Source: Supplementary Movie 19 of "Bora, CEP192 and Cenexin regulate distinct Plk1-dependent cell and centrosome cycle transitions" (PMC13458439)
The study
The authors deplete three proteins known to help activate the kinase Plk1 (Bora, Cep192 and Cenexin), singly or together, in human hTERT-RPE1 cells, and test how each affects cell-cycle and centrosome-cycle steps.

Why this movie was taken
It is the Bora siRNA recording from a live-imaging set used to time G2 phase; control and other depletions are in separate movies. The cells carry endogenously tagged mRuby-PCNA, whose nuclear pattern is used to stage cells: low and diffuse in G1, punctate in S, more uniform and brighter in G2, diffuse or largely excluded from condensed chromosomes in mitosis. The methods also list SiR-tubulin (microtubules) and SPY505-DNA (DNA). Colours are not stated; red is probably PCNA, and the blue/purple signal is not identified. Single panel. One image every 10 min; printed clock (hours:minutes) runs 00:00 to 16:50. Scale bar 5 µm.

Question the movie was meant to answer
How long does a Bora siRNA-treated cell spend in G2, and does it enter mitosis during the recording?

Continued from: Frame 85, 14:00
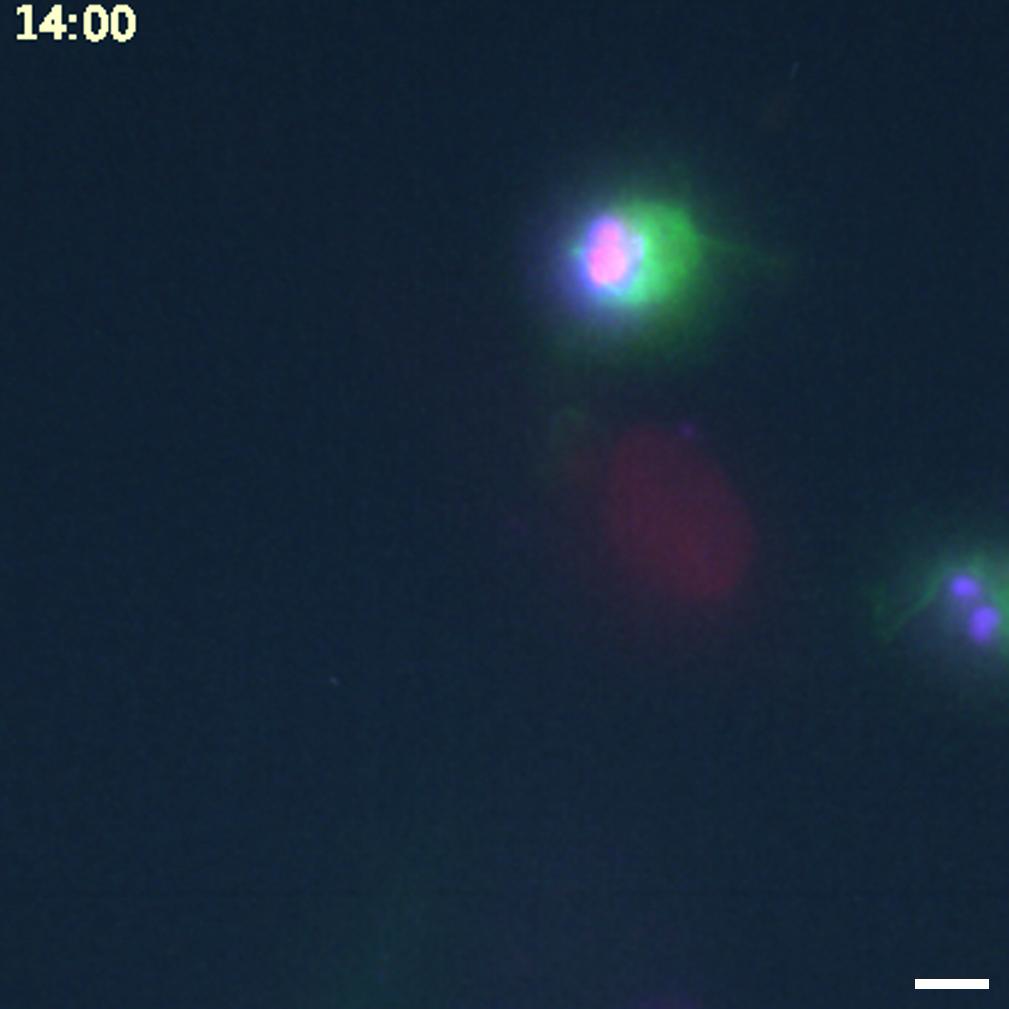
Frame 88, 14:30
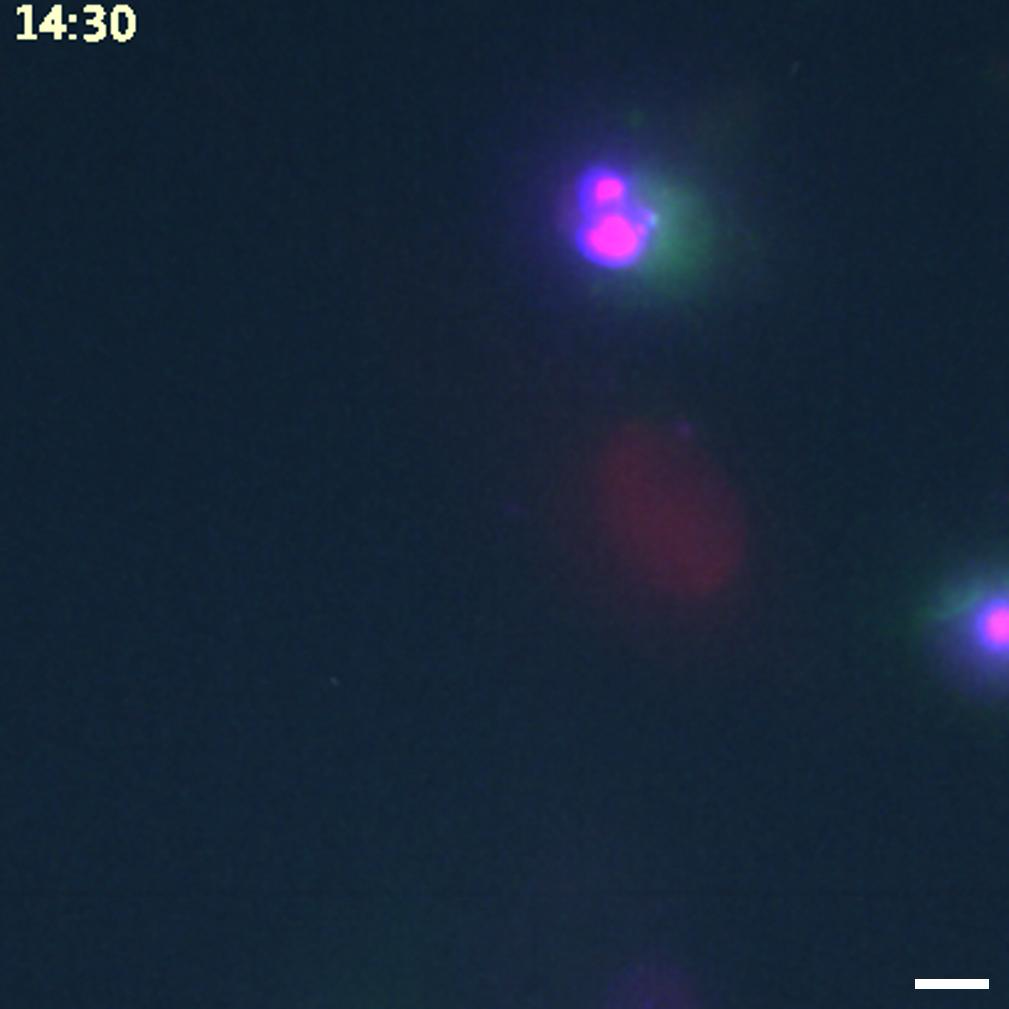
The second cell is now in late apoptosis, with its condensed nucleus breaking into fragments. By 14:20 the two lobes have become separate rounded bodies of unequal size, about 4 and 2 µm across, which edge slightly further apart by 14:30, with tinier pieces beside them. That asymmetry, without a spindle, argues for caspase-driven fragmentation over anaphase. Its SiR-tubulin signal falls sharply and the thin projections fade, so its remaining microtubules are probably breaking down, although focus may contribute.

The small dead cell leaving the field grows brighter still in the probable PCNA channel. Dead cells are unlikely to make new PCNA, so dye uptake or autofluorescence is likelier in both.

The followed cell remains in G2, nearly 14 hours after replication ended, with PCNA even and enclosed. It brightens at 14:10 only, when contrast changes across the whole field, so PCNA itself probably did not rise.

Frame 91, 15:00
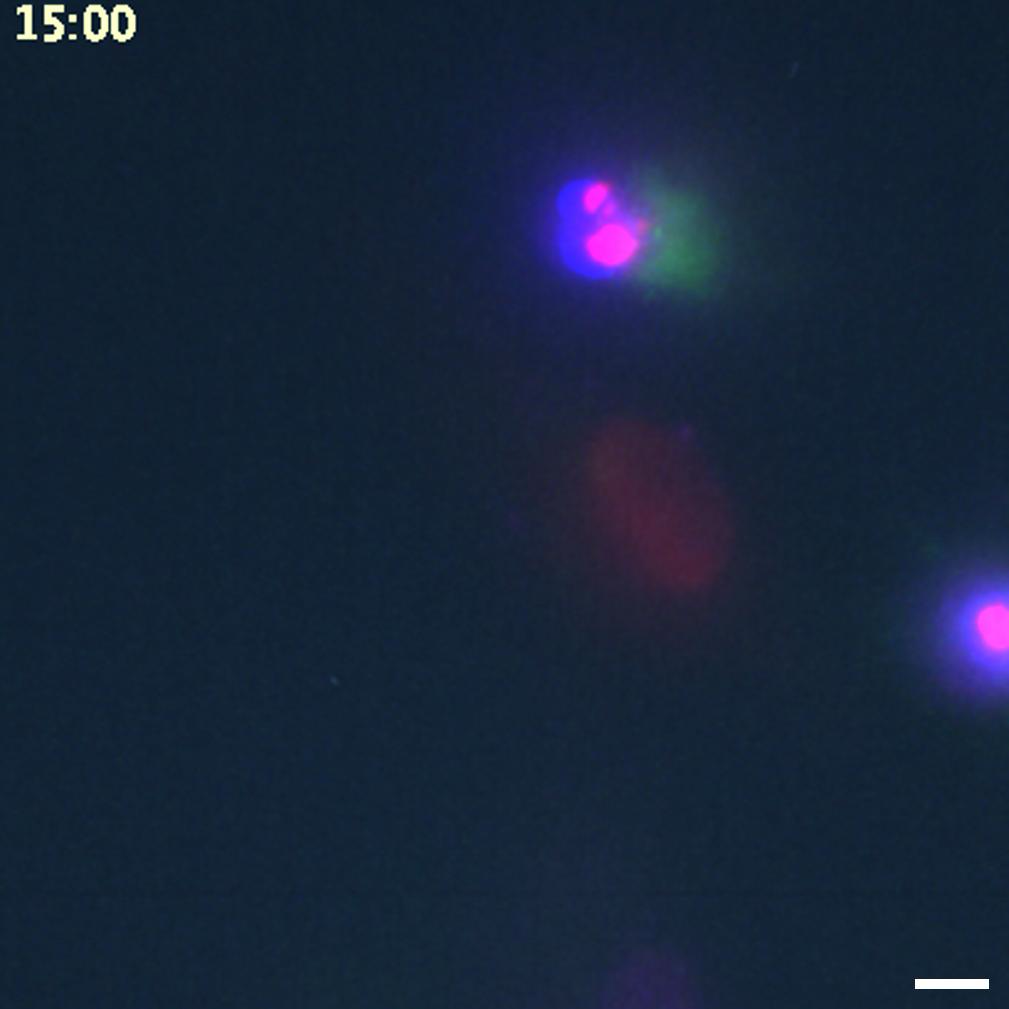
The followed cell remains in G2, nearly 14.5 hours after replication ended, and still has not committed to mitosis. Its PCNA stays weak and focus-free inside a bounded nucleus, so neither envelope opening nor renewed replication is visible. The nucleus shifts about 1 µm and narrows slightly while the perinuclear spot stays put, so the two are probably only loosely coupled.

The second cell's remains continue to separate into parts, as expected late in apoptosis. Its smaller nuclear fragment becomes elongated, with tiny pieces nearby, while the larger one stays compact. The probable SiR-tubulin signal, without visible fibres, gathers into a rounded patch on one side, perhaps a bleb. The probable DNA dye forms lobes around and beyond the cores, but it is saturated here, so its outline cannot be read as chromatin alone.

The dying cell at the field's edge loses its fibrous signal by 14:50 while its core signal grows. Microtubule breakdown and increased dye uptake could explain this, although tumbling or focus may contribute.

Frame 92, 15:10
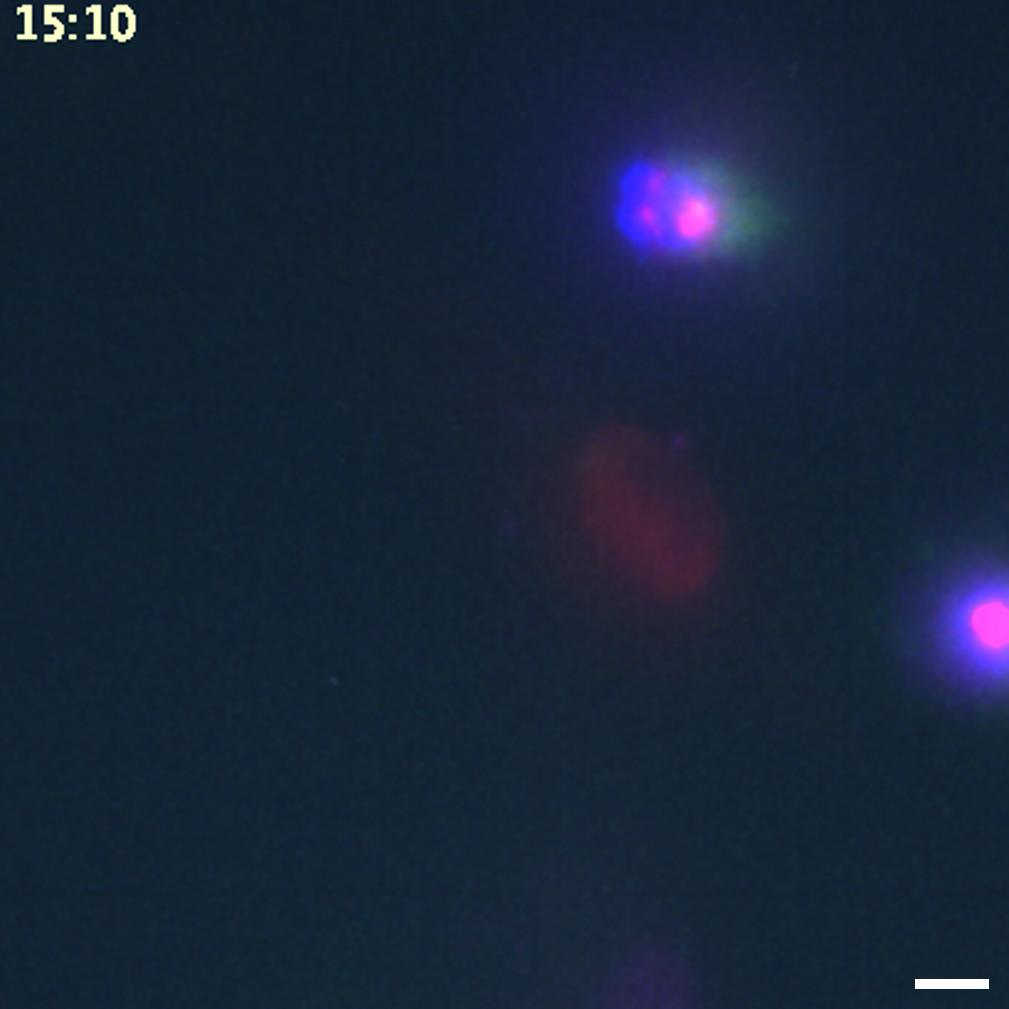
The followed cell remains in G2, a little over 14.5 hours after replication ended, and still shows no commitment to mitosis. Its PCNA stays weak, even and enclosed in a focus-free oval nucleus, so the envelope is probably intact. The nucleus and perinuclear spot shift together by nearly 1 µm, which weakens my suggestion that they are only loosely coupled.

The second cell's remains move about 5 µm as a unit, probably because the dead cell is losing adhesion and rolling. The larger nuclear fragment now lies farther from the lobes of probable DNA dye and nearer the probable SiR-tubulin patch, which appears smaller and partly overlapped. Two small, dimmer bodies lie among the lobes, where one elongated fragment and tiny pieces were seen before. Further fragmentation is possible, but rotation and the softer focus could produce the same change. The dying cell at the field's edge keeps its compact, round core and barely moves.

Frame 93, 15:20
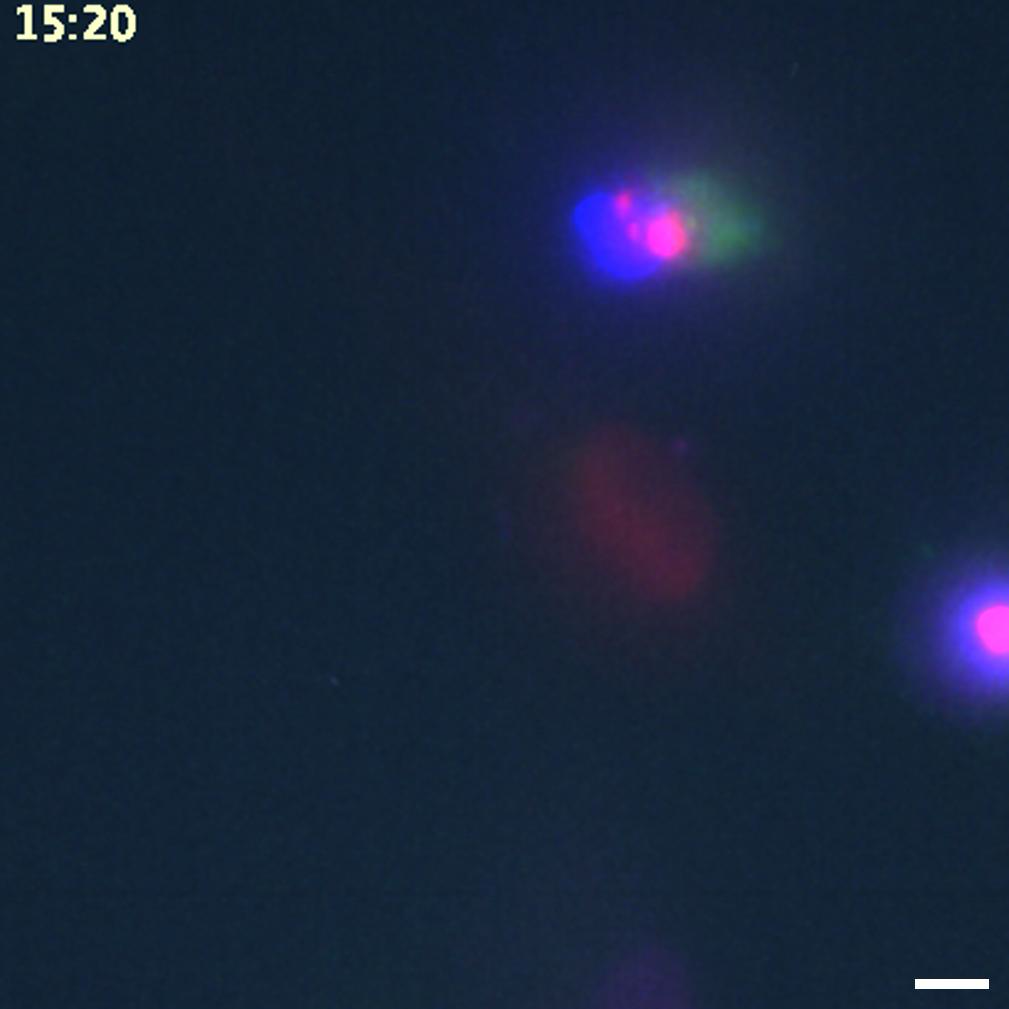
The followed cell remains in G2, about 14 hours 45 minutes after replication ended, and does not visibly commit to mitosis. Its PCNA stays enclosed and free of foci, and the nucleus shifts by only about half a micron, too little to settle how tightly the perinuclear spot is coupled to it.

The second cell's remains now sort into clearer compartments, as in a late apoptotic body. The two small bodies sharpen beside the large nuclear fragment, which supports real fragmentation, although better focus or another roll of the cell, which shifts by about 3 µm, probably contributes. The lobes of probable DNA dye now look like one smooth, rounded mass, mostly away from the fragments. That suggests a bleb or dye-filled cytoplasm as much as chromatin, though the large fragment also carries some of this signal. The probable SiR-tubulin patch is broader and less overlapped again, so its apparent shrinkage at 15:10 was probably a change of view, not tubulin loss.

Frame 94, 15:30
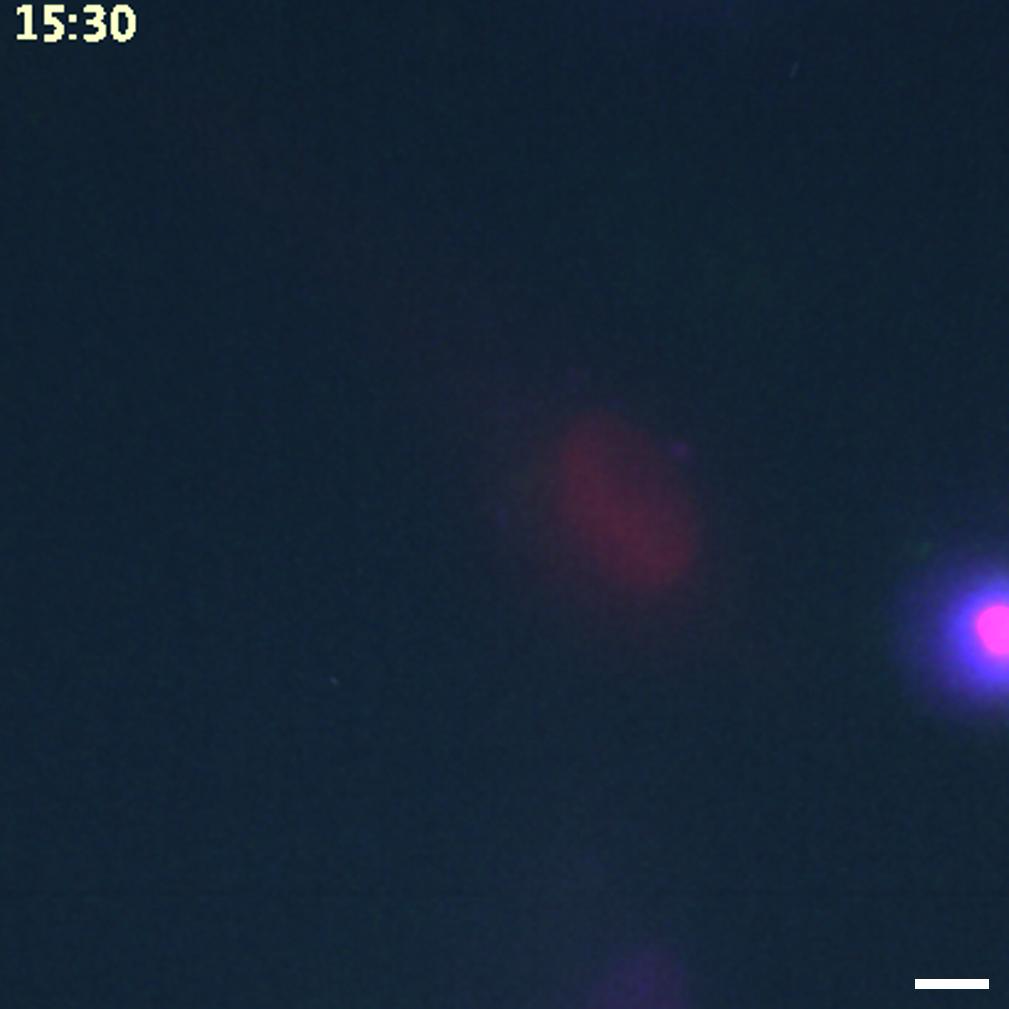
The second cell's remains have probably come off the dish, the likely end of the loss of adhesion suggested by their rolling at 15:10. The nuclear fragments, the rounded mass and the SiR-tubulin patch all vanish within one interval and leave no debris. Lysis or engulfment should leave some fragments or dye behind. A faint new glow of the probable DNA dye at the nearest edge of the field, about 15 µm from where the remains lay, may be the body drifting out of view. RPE1 cells lose their anchorage late in apoptosis, so any medium flow could carry it off.

The followed cell remains in G2, nearly 15 hours after replication ended, with PCNA even, enclosed and free of foci. Its nucleus moves just over 1 µm while the perinuclear spot, now beside its flank, barely moves, which again favours loose coupling between them. With the dead cell's glare gone, the followed cell shows a faint, tapering process more than 30 µm long, reaching past the vacated site, so it is strongly polarised rather than rounding up. The dying cell at the field's edge keeps its compact core.

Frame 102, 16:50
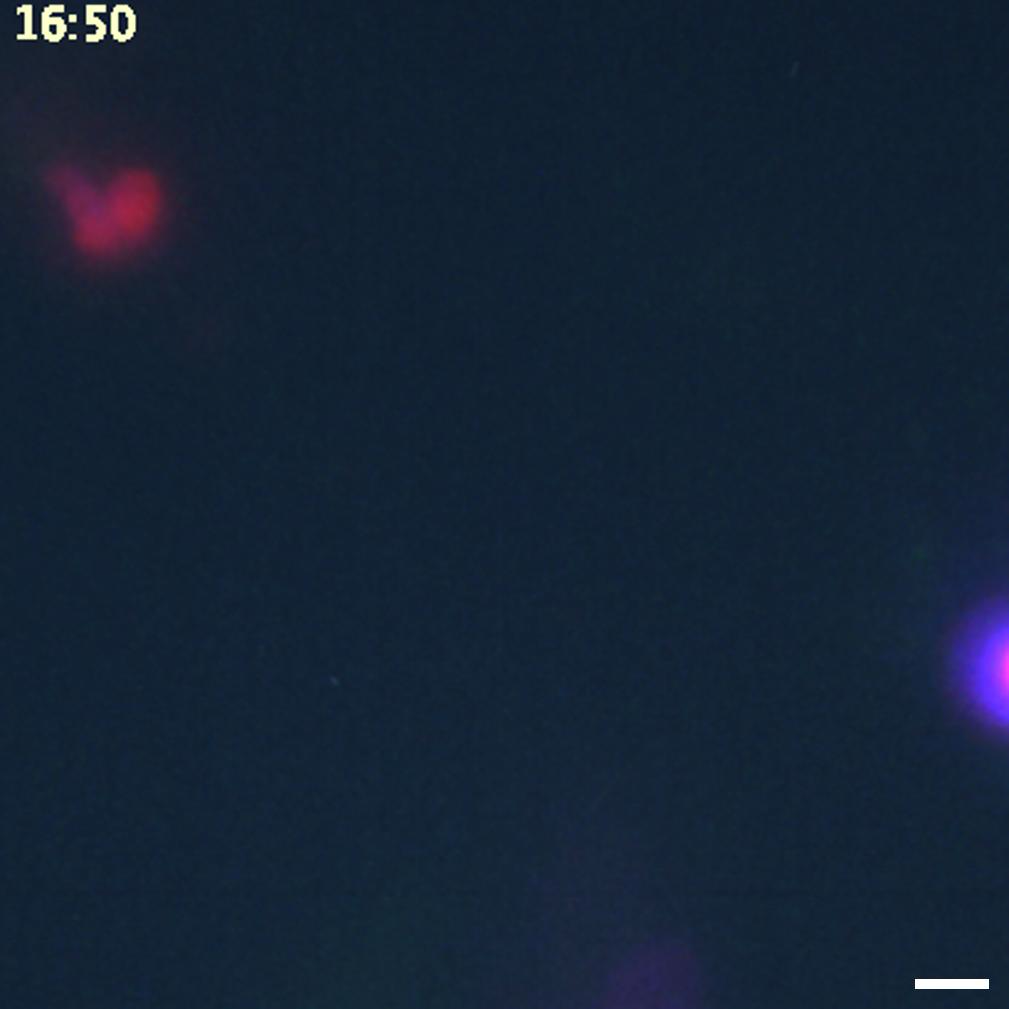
The followed cell is probably starting to die from G2, without entering mitosis. It stays calm until 16:30, with PCNA even and enclosed in an oval nucleus and a long faint process stretched out ahead of it. By 16:40 the nucleus has shot about 26 µm in one interval along that process. That is quick for RPE1 crawling and the other bodies hardly move, so a detached rear recoiling toward the attached process probably contributes. By 16:50 the nucleus is folded into a V only about 7 µm across. Its mean PCNA signal is more than double that at 16:30 while the summed signal hardly changes, so the same PCNA is packed into a shrunken nucleus rather than released. The probable DNA dye also brightens, most in the notch, as compacting chromatin would.

After envelope breakdown, PCNA should spread through a larger round cell around dark chromosomes, as it did in the neighbour that divided; that is not seen. The second cell also shrank, notched and jumped before its apoptosis, but a single frame cannot exclude reversible crumpling as the cell contracts.

G2 therefore lasted at least 16 hours, measured to 16:40, about four times the control cell's four hours, with no visible mitotic entry. This strongly suggests a block, but death or light stress complicates attributing it to Bora loss, and the neighbour did divide.

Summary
PCNA clamps polymerases at replication forks, so its foci report ongoing replication. Bora, phosphorylated by cyclin A-Cdk, is known to help Aurora A activate Plk1, which promotes Cdk1-cyclin B activation and mitotic entry [PMC7812317]. The followed Bora siRNA cell began in very late S phase, with two large PCNA foci and a smaller one. These disassembled stepwise, and the last trace vanished between 00:30 and 00:40, marking G2 onset. PCNA then stayed nuclear and focus-free, dimming gradually while the nucleus migrated, creased (07:10–08:30) and alternated between oval and teardrop shapes. No envelope opening, mitotic rounding or chromosome separation appeared.

Other cells fared differently. One neighbour entered mitosis at 06:50 and had separated its DNA, with midzone microtubules between, by 07:30. A probable dead body drifted through from 11:20 to 12:00, and a second nucleus condensed from 13:00 and fragmented by 14:20. The followed nucleus shot 26 µm along a long process by 16:40 and crumpled into a compact V at 16:50, probably the start of death rather than mitosis.

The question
The movie answers partly. G2 lasted at least 16 hours, from foci loss (00:30–00:40) to the last intact-looking nucleus at 16:40, and no mitotic entry was visible; the control cell in the companion recording took about four hours. Frames at 00:00–00:40 set the start; those at 07:50, 11:50 and 14:30 show enclosed, focus-free PCNA. The final duration is unknown because the recording stops with an ambiguous V-shaped nucleus. Retained, concentrated PCNA argues against mitosis, but one frame cannot settle it. PCNA alone also cannot distinguish true G2 from a non-cycling state with replicated DNA. The neighbour's division shows the block is not universal; being focus-free from 00:00 to 06:40, it too probably had a long G2. In other work, Plk1 inhibition delayed RPE1 entry by about 4–6 hours and kept most cells out of mitosis at high doses [PMC11962124]. Attribution to Bora needs more cells and confirmed depletion.

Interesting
PCNA dims during the long wait: its mean nuclear signal fell by about a third in just over three hours of G2, while the control cell's stayed level. Besides bleaching or focus change, the cell may have left G2 through p53-p21 and premature APC/C-Cdh1 activity, known routes to senescence [PMC5418196]. Confidence is low. Track cyclin B1 and p21 alongside PCNA, with bleaching controls and a Bora rescue.

Several bodies look apoptotic, and the followed cell may die directly from interphase. The second cell's death is fairly secure; a link to Bora loss is not, since dyes and light could kill cells. Compare death rates using a caspase reporter, fewer exposures, dye-free cells and siRNA-resistant Bora.

The nucleus reversibly tapers toward a perinuclear spot, suggesting pulling near the centrosome. The deformation is clear, but the spot's identity and any force are guesses, and their coupling varied. Label centrin and lysosomes, then perturb dynein, microtubules or actomyosin, comparing controls to learn whether prolonged G2 matters.

